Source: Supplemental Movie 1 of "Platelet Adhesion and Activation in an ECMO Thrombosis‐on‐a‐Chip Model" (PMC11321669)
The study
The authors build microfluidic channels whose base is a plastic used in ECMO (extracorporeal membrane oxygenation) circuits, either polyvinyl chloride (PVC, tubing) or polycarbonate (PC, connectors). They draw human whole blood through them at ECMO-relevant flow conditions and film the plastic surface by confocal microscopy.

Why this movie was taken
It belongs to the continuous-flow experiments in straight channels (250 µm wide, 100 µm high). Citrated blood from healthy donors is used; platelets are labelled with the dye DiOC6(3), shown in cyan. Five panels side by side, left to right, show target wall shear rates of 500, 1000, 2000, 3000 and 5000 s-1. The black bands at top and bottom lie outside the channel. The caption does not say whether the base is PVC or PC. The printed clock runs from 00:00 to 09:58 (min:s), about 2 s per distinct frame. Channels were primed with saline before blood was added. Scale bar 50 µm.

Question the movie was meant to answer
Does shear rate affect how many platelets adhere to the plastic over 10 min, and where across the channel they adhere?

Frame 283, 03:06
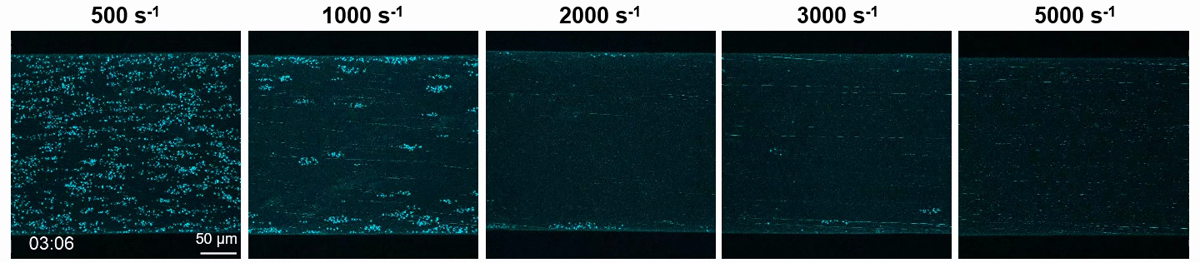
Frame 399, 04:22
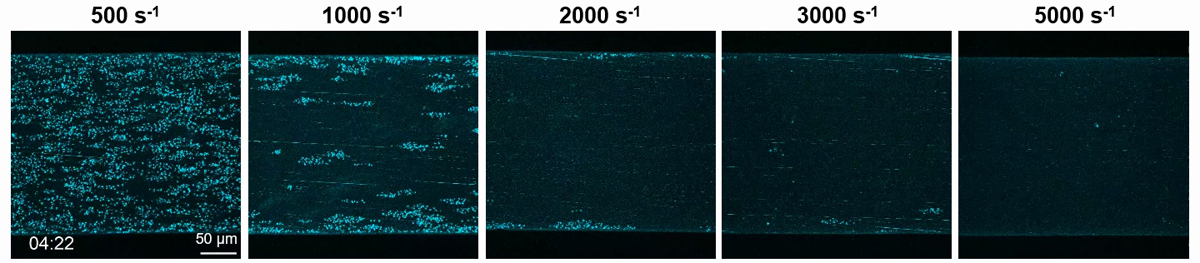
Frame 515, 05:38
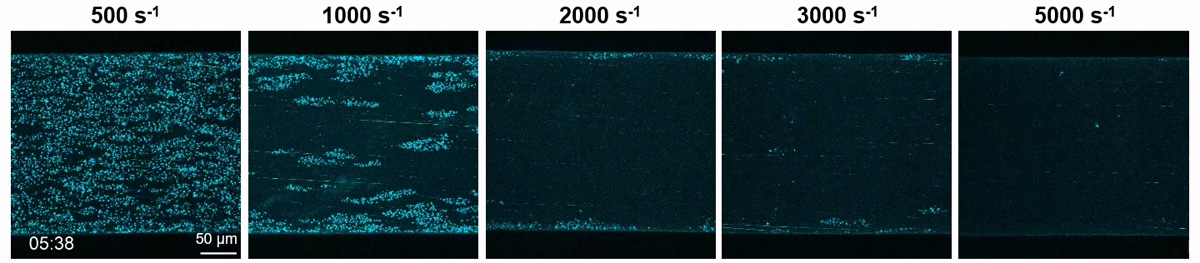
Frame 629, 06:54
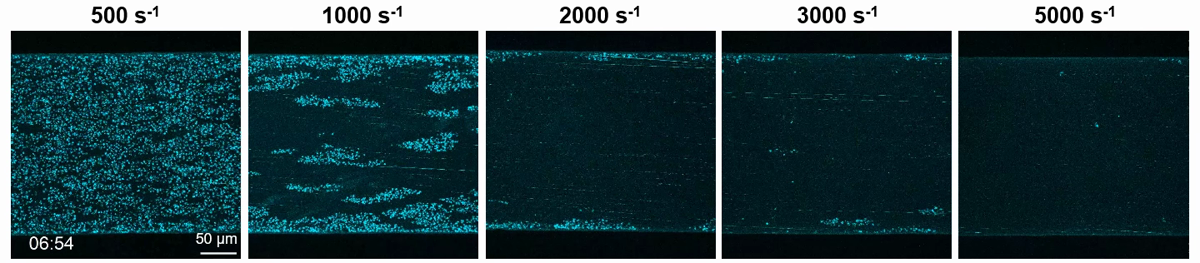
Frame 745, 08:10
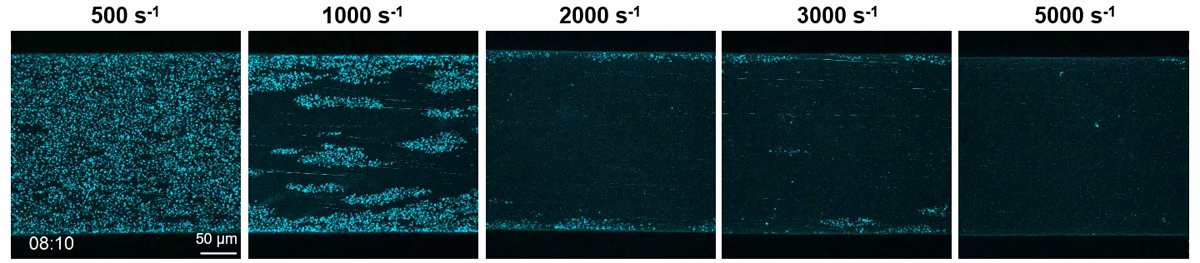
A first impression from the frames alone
Islands lengthen from one end, very probably the downstream end, while the other stays fixed. Frames show: several islands at 1000 s⁻¹ keep one end almost stationary while the other advances by about 10 to 17 µm per interval, all toward the same side. A deposit at 3000 s⁻¹ does likewise. Inference: newcomers are caught in the slow wake of anchored cells, or in a downstream plume of released agonist. Rolling of captured cells over the island to its rear would look the same. These mechanisms predict different capture positions, so the polarity can be used to separate them.

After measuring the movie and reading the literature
Platelet islands on plastic grow mainly downstream
When blood flows over plastic at a shear rate of 1000 per second, patches of stuck platelets lengthen mainly at their downstream end: in one filmed channel 105 of 119 front landings had older platelets only upstream.

What cannot be answered comes first. Reversing flow, blocking ADP, comparing inert bumps or imaging faster than 2 s would separate the causes; none can be done with these movies. The cause is therefore untested. The polarity itself is seen.

In blood drawn over plastic at 1000 s-1, platelets form separate islands in mid-channel. In the four islands scored, the upstream end moved 1 µm or less; downstream gain was readable in three, and only one (D, 70 to 135 µm) is clean at both ends to the last frame. A fifth band gained an upstream deposit and was not scored. Steps are irregular, 0-19 µm per 76 s with one of 46 µm. Flow is rightward by the arrow in Fig 2A, and image drift mostly goes the other way.

Single arrivals carry the claim. At 1000 s-1, 105 of 119 one-sided landings had older platelets only upstream; shuffling arrival times gives 42 against 47. Fixed sticky streaks cannot give such a time order. The pair bias is zero by 40-80 µm. At 500 s-1 landings are 53 to 33, at the edge of the null; at 3000 s-1 12 to 3, within it; at 2000 s-1 too few. A difference in short-range bias between 500 and 1000 s-1 disappears when arrival number is matched.

All five regions in the three other movies lean the same way, but only two, in Movies 3 and 4, have a null cross-stream control. That control is also non-zero in this movie at 1000 s-1, so z values are approximate.

At 1000 s-1 most kymograph tracks start abruptly and stay vertical, so the front advances by landing, a median 7-8 µm beyond the nearest upstream platelet. In the two 3000 s-1 deposits some bound platelets also creep 10-25 µm downstream while the founder stays, although the median patch does not move. One of those deposits also extended upstream before retreating. Fast rolling between frames is not excluded.

The best explanation is short-range secondary capture behind, or after contact with, an adherent platelet. An agonist plume remains live: the bias at 20-40 µm and the gaps would suit it. Contrary to the first reader's hope, polarity alone does not separate them, since all predict downstream growth.

The paper mentions streaks in the flow direction and leading-end growth of aggregates, but in what was read does not measure this polarity in monolayer islands. The nearest opened paper describes downstream-side capture of tumour cells by neutrophils. This is a new case of a known kind.

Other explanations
1. Agonist plume, about 20%. For: the gaps, the 20-40 µm reach, P-selectin moving downstream within platelets (paper). Against: low PAC-1, no excess at 40-80 µm. Untested: no inhibitor.

2. Rolling or creep of captured cells to the rear, about 15% as main cause; a visible contributor in the two 3000 s-1 deposits. There, some bound platelets creep 10-25 µm downstream over minutes while the founder stays; after 300 s 7.8% of patch matches move faster than +3 µm/min against 1.4% backward. But the median match does not move (-0.07 µm/min), and before 300 s the split is 2.9% v 1.7%. At 1000 s-1 late it is 2.3% v 1.7%. Precursor spots upstream of arrivals are not in excess: 1300 v 1273 expected at 1000 s-1, 33 v 43 at 3000. This null had no positive control and misses fast rolling, so it does not exclude the rival.

3. Fixed sticky streaks, under 5%: they predict no time order; shuffling rejects this at 1000 s-1.

4. Drift, merging or thresholding, under 5%: drift goes the other way and far pairs show no bias. The non-zero cross-stream control at 1000 s-1 (-0.085, z -2.3) shows that z values are not exact.

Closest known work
Nearest opened: PMC3281875 (passages read). Moving tumour cells are captured by an adherent neutrophil on its downstream side, not upstream or laterally; drag and contact time are proposed. Same: one-sided capture behind an adherent cell. Differs: tumour cells and neutrophils, low shear, single pairs, no growing layer.

PMC5409849 (passages read): platelets briefly touching upstream agonists adhere more downstream. Same: downstream priming in whole blood. Differs: stamped proteins, separate capture region, no islands.

PMC3788741 (abstract only): simulated velocity drops both upstream and downstream of a thrombus.

Source PMC11321669: streaks in the flow direction; leading-end growth of aggregates.

Left as new: counted, one-sided, gapped landing in platelet monolayer islands on bare plastic. Older thrombus-growth and leukocyte-recruitment papers are recalled, but the searches did not return them, so prior reports may exist.

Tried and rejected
Shear dependence at 3.5-10 µm: vanishes between 500 and 1000 s-1 when arrival number is matched.
Polarity at 500, 2000 and 3000 s-1 by front landings: same direction, not clearly beyond shuffling.
Precursor hops: no upstream excess, no positive control.
Spot-following tracker not used for creep: it can swap to newer neighbours.
Creep at 2000 s-1: 8.9% v 2.7% after 300 s but 8.2% v 7.5% before.
Cross-stream control: zero at 500 s-1, but non-zero at 1000, 2000 and partly 3000 s-1 and in 3 of 5 regions of the other movies. Growth out from side walls or residual drift could do this.
Spots are undercounted in dense areas. The movie shows one channel per shear rate, so there are no donor statistics.

